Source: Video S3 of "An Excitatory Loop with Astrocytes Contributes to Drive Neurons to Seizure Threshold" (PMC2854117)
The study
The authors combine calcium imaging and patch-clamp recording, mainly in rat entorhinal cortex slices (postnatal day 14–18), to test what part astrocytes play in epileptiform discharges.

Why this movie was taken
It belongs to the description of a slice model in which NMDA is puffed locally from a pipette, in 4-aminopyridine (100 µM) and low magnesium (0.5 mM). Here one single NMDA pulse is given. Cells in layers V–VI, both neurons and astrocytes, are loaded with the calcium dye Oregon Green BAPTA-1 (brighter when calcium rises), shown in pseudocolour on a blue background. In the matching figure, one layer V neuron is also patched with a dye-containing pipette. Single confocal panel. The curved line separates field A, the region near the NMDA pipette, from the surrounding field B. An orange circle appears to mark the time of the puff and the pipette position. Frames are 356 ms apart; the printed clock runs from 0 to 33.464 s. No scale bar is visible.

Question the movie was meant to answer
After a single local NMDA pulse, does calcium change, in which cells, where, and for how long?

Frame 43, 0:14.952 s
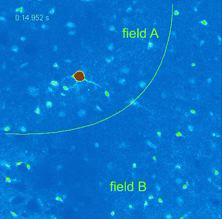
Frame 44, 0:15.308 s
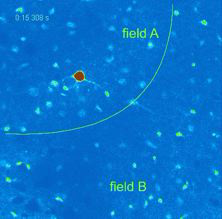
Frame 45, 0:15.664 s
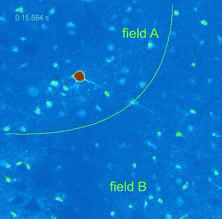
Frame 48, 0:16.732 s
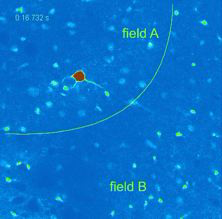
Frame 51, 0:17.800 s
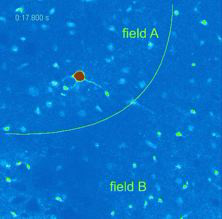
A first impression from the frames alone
Long-range output stops while calcium in the puffed neurons is at its highest. The field B neuropil events occur during the rise (the last clear one at 15.7 s), yet field A calcium peaks at about 16.0 s and stays high for seconds with field B near baseline. High somatic calcium is therefore not matched by effective output. Possible causes are strengthening inhibition, depressed synapses, loss of synchrony, or neurons entering depolarization block while NMDA receptors still admit calcium. The brief window for spread may matter for why one pulse fails to ignite a discharge.

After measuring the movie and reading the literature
Surround flashes end while puffed neurons stay active
After one NMDA puff, three brief calcium flashes cross the surrounding tissue within 2.5 seconds and then stop, while calcium in the puffed neurons is at its peak; slow calcium decay explains part of this, but most of those neurons still seem to be driven for a second or two, and why nothing spreads then is untested.

What cannot be tested comes first: no field B currents, no faster imaging and no second single-pulse trial are available, and only one field A cell was patched. This is one slice and one such trial.

After a single NMDA puff the tissue around the puffed group is not silent. The faint dye between field B cells steps up three times, at 13.2, about 14.6-15.0 and 15.7 s. No later widespread event appears down to about half the size of the last, nor in any of four sub-regions. Field A cell bodies peak at 15.7-16.0 s and fall to half by about 19 s. The reader's timing holds; 'stays high' is a decay, and field B keeps about a fifth of its peak for a second or more.

Is this a real separation of activity from output? Partly. Cell bodies decay several times more slowly than neuropil in the same slice, so a calcium peak at the last network event is expected. Drive after frame 46 is lower than before at every decay time tried. But it is not gone. Using each cell's own decay from Video S4, 12 of 18 cells still show drive at frames 47-52, at a median 43% of the earlier level; the count runs from 15 to 3 of 18 as the assumed decay goes from 1 to 3 s. Some of this may be calcium entry through NMDA receptors without spikes.

The single patched cell gives spikes. Its trace in Fig 4D1 matches the movie's dendrite within about 0.4 s, and its densest burst, at about 16.4-17.4 s, follows the last field B event. That cell is not in depolarization block. The others were not recorded.

Video S4 argues against a lasting stop. After a double pulse there is a lull of about 4 s in whole-field B events, with some local rises, and then seven B events while field A calcium is at 79-96% of its pre-ictal peak. High somatic calcium does not prevent spread.

Inhibition, desynchronised firing or weak drive could each explain the gap. The laboratory's later work shows inhibitory barrages in this model, and others show surround neuropil signals with restrained cells. Against inhibition being required, Fig S3 shows single pulses staying local with GABA-A receptors blocked.

The paper plots most ingredients but says field B neurons were not activated, and in the passages and figures read does not measure field B neuropil after one pulse. What remains is an unreported timing detail with an untested cause.

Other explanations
1. Depolarization block of field A cells (about 4% as main cause). Against: 1 of 1 patched cell. Fig 4D1 matches this movie (dendrite and green-trace times agree within about 0.4 s, read by eye) and shows full-height spikes at about 14.2, 14.9, a dense burst about 16.4-17.4, then 18.2 and 19.0 s. The other field A cells were not recorded and could differ; S4 also speaks against it.
2. Rising feed-forward inhibition (about 15%). For: inhibitory barrages precede recruitment in this model and in zero-Mg2+; the S4 lull fits too. Against: S4 events resume; Fig S3 shows a single pulse can also stay local with GABA-A receptors blocked (2 open arrowheads), so inhibition is not required for a local response, though that is another model. Untested here.
3. Loss of synchrony between still-active field A cells (about 10%). For: patched burst after the last B event. Against: only 3 of 18 cells have a distinct late rise. Untested.
4. Depressed synapses (below 5%). Against: larger later B events in S4.
5. Small, local or fast B events missed at 356 ms: possible, not excluded below about half the frame-45 size.
6. Movie artefact (below 3%): no drift or repeats; S4 serves as positive control.

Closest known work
Nearest: PMC4751973 (opened; same laboratory and NMDA/4-AP model): a single pulse gives a transient 10-20 s depolarization with calcium rises and ignites in only 15% of trials; inhibitory barrages delay progression. Same: focal activation without ignition. Left as new: timing of surround neuropil events within the single-pulse response.
PMC2854117 (opened; source): same trial in Fig 4D1, without neuropil.
PMC6462485 (opened; zero-Mg2+): large surround neuropil signal with restrained somata, PV and SST interneurons bursting. Same: neuropil without somatic recruitment. Differs: model; no comparison with a puffed focus.
PMC12295800 (abstract only): 4-AP, interneurons rather than pyramidal cells enter depolarization block.
PMC3764634 and PMC3591699 were tried for Cammarota 2013 and were not available; not used as evidence.

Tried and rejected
Drift, repeated frames, saturation. Distance-graded spread or diffusion: steps occur in all distance bands without delay beyond the raster. Hidden later B events: 0 of 4 sub-regions in S3, many in S4 with the same test. Depolarization block in the patched cell. Withdrawn from my first version: that kinetics alone accounts for the mismatch; the per-cell test went against it (12 of 18 cells).

